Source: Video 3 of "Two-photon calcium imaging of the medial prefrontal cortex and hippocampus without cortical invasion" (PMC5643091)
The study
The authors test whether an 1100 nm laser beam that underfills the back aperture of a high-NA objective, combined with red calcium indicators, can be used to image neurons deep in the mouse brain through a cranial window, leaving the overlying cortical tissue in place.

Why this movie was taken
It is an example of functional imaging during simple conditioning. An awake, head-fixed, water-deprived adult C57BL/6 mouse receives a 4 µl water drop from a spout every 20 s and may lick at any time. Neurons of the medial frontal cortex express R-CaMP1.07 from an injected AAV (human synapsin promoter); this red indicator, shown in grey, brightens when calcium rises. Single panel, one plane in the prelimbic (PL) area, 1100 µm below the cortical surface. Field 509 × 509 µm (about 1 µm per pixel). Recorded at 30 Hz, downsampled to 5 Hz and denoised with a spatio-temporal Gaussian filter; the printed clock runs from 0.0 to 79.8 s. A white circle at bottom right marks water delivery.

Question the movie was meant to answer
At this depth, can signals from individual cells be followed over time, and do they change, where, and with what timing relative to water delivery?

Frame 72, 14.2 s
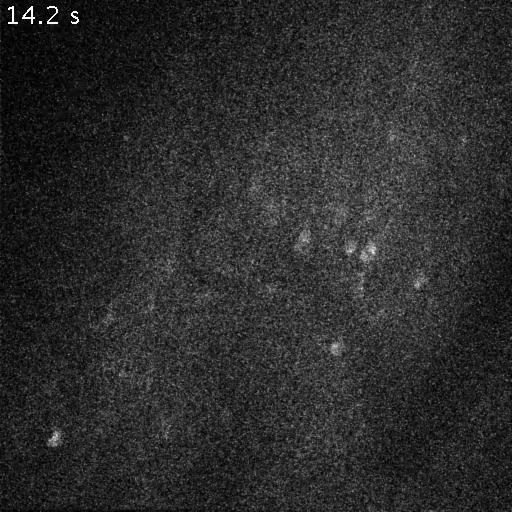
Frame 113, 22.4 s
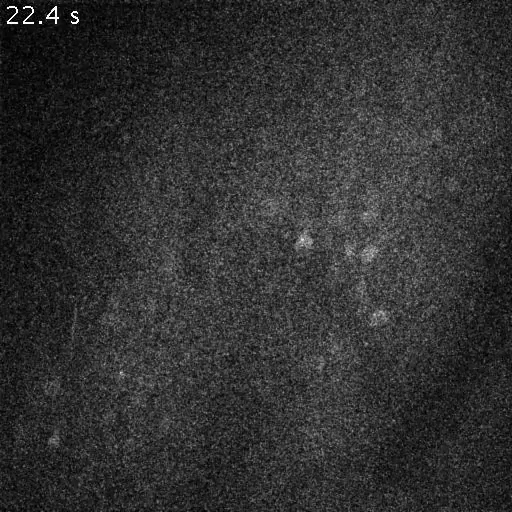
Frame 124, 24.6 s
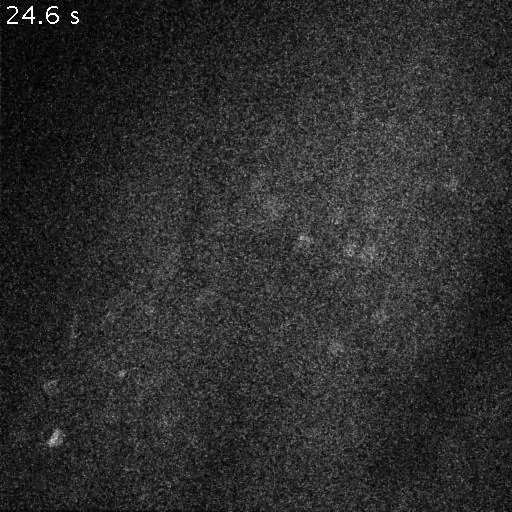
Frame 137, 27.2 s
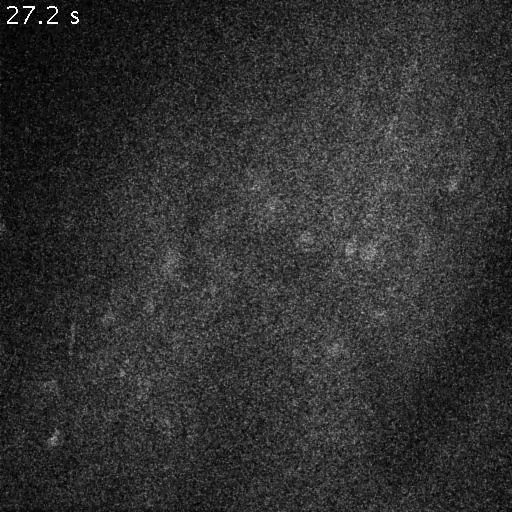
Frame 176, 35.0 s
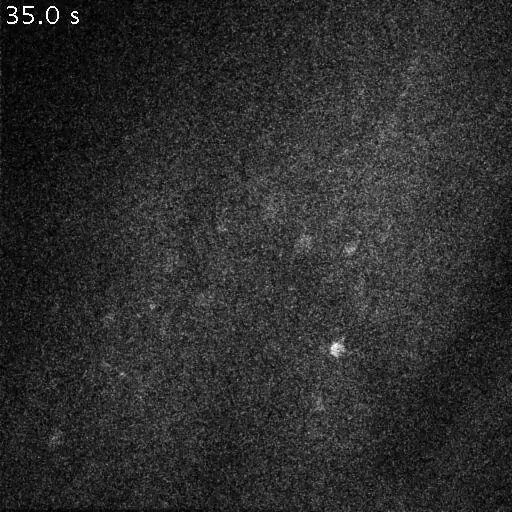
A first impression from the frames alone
Post-water burst recurs after all four drops but starts later each time. Frames show this soma brightening after markers at 4.4, 24.8, 45.2 and 65.6 s, with onsets near 7.2, 28.0, 49.4-50.4 and 70.6-71.2 s. The delay grows from about 3 s to more than 5 s. A direct sensory response should hold its latency. Inference: the burst may follow something that slows across trials, such as the end of drinking, a lick pause or falling thirst. Alternatively, the cell may run on its own slow cycle of about 21 s and slide past the drops. A burst at 0.4-1.6 s, before any drop, shows it is not purely reward-driven.

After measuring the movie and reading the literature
Late post-water burst, possibly tied to movement
One deep frontal-cortex neuron lit up about three to five and a half seconds after each of four water drops, and a small brain movement followed each of these four bursts by one to two seconds, but three other bursts had no clear movement, so a link to the mouse's behaviour is possible rather than proven.

What cannot be settled comes first. There is no lick record for this movie, only four drops, and no second movie of the same kind. The tests that would decide between the readings cannot be run, and the one substitute I could run, whether movement stops at the burst, was negative (p=0.25).

The burst itself is real. One soma at (337,346) brightens several-fold while its surround stays flat. After drops at 4.4, 24.8, 45.2 and 65.6 s, its first rise comes with delays of 3.25, 3.35, 4.65 and 5.43 s, after 4 of 4 drops. 'Later each time' overstates this: only two of three steps exceed one frame, and the trend is nominal (p=0.04, n=4). Three of seven bursts lie elsewhere, at 0.70, 31.65 and 34.29 s, one before any drop. Alignment to drops is modest: p=0.017 when the cell's own intervals are shuffled, and a circular-shift test gives 0.13.

The pixels keep a trace of movement. Frames were registered, and the last rows carry the brightness profile of the top of the field, wrapped round. This strip shows a displacement after 4 of 4 of these bursts, at about 9.6, 29.8, 51.2 and 72.2 s. Its delay moves with the neuron's (r=0.99, n=4), and the neuron leads by 2.0 to 1.2 s; circular-shift p is 0.0075. The brightening precedes the displacement, and only 1 of 45 sites rises before all four, so motion is unlikely to make the signal.

Much counts against a tight link. Only 4 of 7 bursts have a clear displacement. One displacement, at 68.2 s, has no burst. The first is weak and absent in every column block (z<3). Summed over all rows, only 72.2 s stands out, and p weakens to 0.01 and 0.0475. The rows were chosen after looking, and once shared drop timing is granted, the pairing is 2 of 24 permutations.

I therefore put an event of the mouse's own pacing at about 50%, a jittered water response or chance at 35%, and a 21 s clock at 12%, since three bursts break it. What the movement is, and whether thirst or drinking time matters, is untested.

The paper plots averaged peak times across the interval and attributes early ones to licking. In what I read it does not follow latency over trials. Rat prelimbic neurons are already known to follow licking bouts, including their ends. What remains new is one cell over four drops.

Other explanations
1) Drop-triggered late response with jitter, or chance alignment of an irregular cell picked by eye (about 35%). For: 7 events in 80 s, 4 drops, first two delays equal, interval-shuffle p only 0.017 and circular shift 0.13; 3 of 7 bursts without movement. Against: covarying displacement latencies, post hoc, n=4.
2) Free-running cycle of about 21 s (about 12%). For: intervals 20.5, 21.7, 21.2 s; autocorrelation 0.24 at 21 s. Against: 3 of 7 events (0.70, 31.65, 34.29 s) break it, and the displacement shifts with the cell.
3) Falling thirst or longer drinking (a variant of the best explanation): untested; four drops and no lick record cannot separate drift from scatter.
4) Motion, focus or registration artefact making the brightening (about 3%). Against: brightness rises 1.2-2 s before the displacement, is several-fold and lasts seconds, the ring is flat, and 1 of 45 sites rises before all four displacements.

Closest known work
Nearest, opened: PMC3622888 (passages): rat mPFC, lick-related cells mostly rostral prelimbic; activity driven by consumption; 25.3% of neurons with bout-onset and 6.8% with bout-offset modulation. Same: prelimbic firing tied to the structure of drinking. Different: rat spikes, ±200 ms windows. Left as new: one mouse PL cell with a 3-5 s latency that covaried with a brain displacement over four drops.
PMC3583875 (passages): rat PL reward responses fast (about 0.1 s), IL delayed (about 1 s, collection). This PL-labelled cell is later than both.
PMC9075950 (passages): mouse Purkinje cells ramp before lick-bout termination in a timed water task; similar idea, cerebellum.
Search listings only, not opened: PMC4375994, PMC4529742.

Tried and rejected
Frame differences and whole-image shift as motion signals: uninformative, frames already registered. Sum of bottom-row darkening: only two times above z=3. Wrap-model sum over all rows: only 72.2 s above z=2. Clipped or row-restricted versions gave the four transients. Mean-response circular shift: p=0.13. Movement stopping after the burst: p=0.25. Motion jitter correlates with field brightness (0.60; control rows -0.31), not pursued. Twin cell: none; soma (169,266) correlates at 0.47 but has other event times. Video 5: no match.

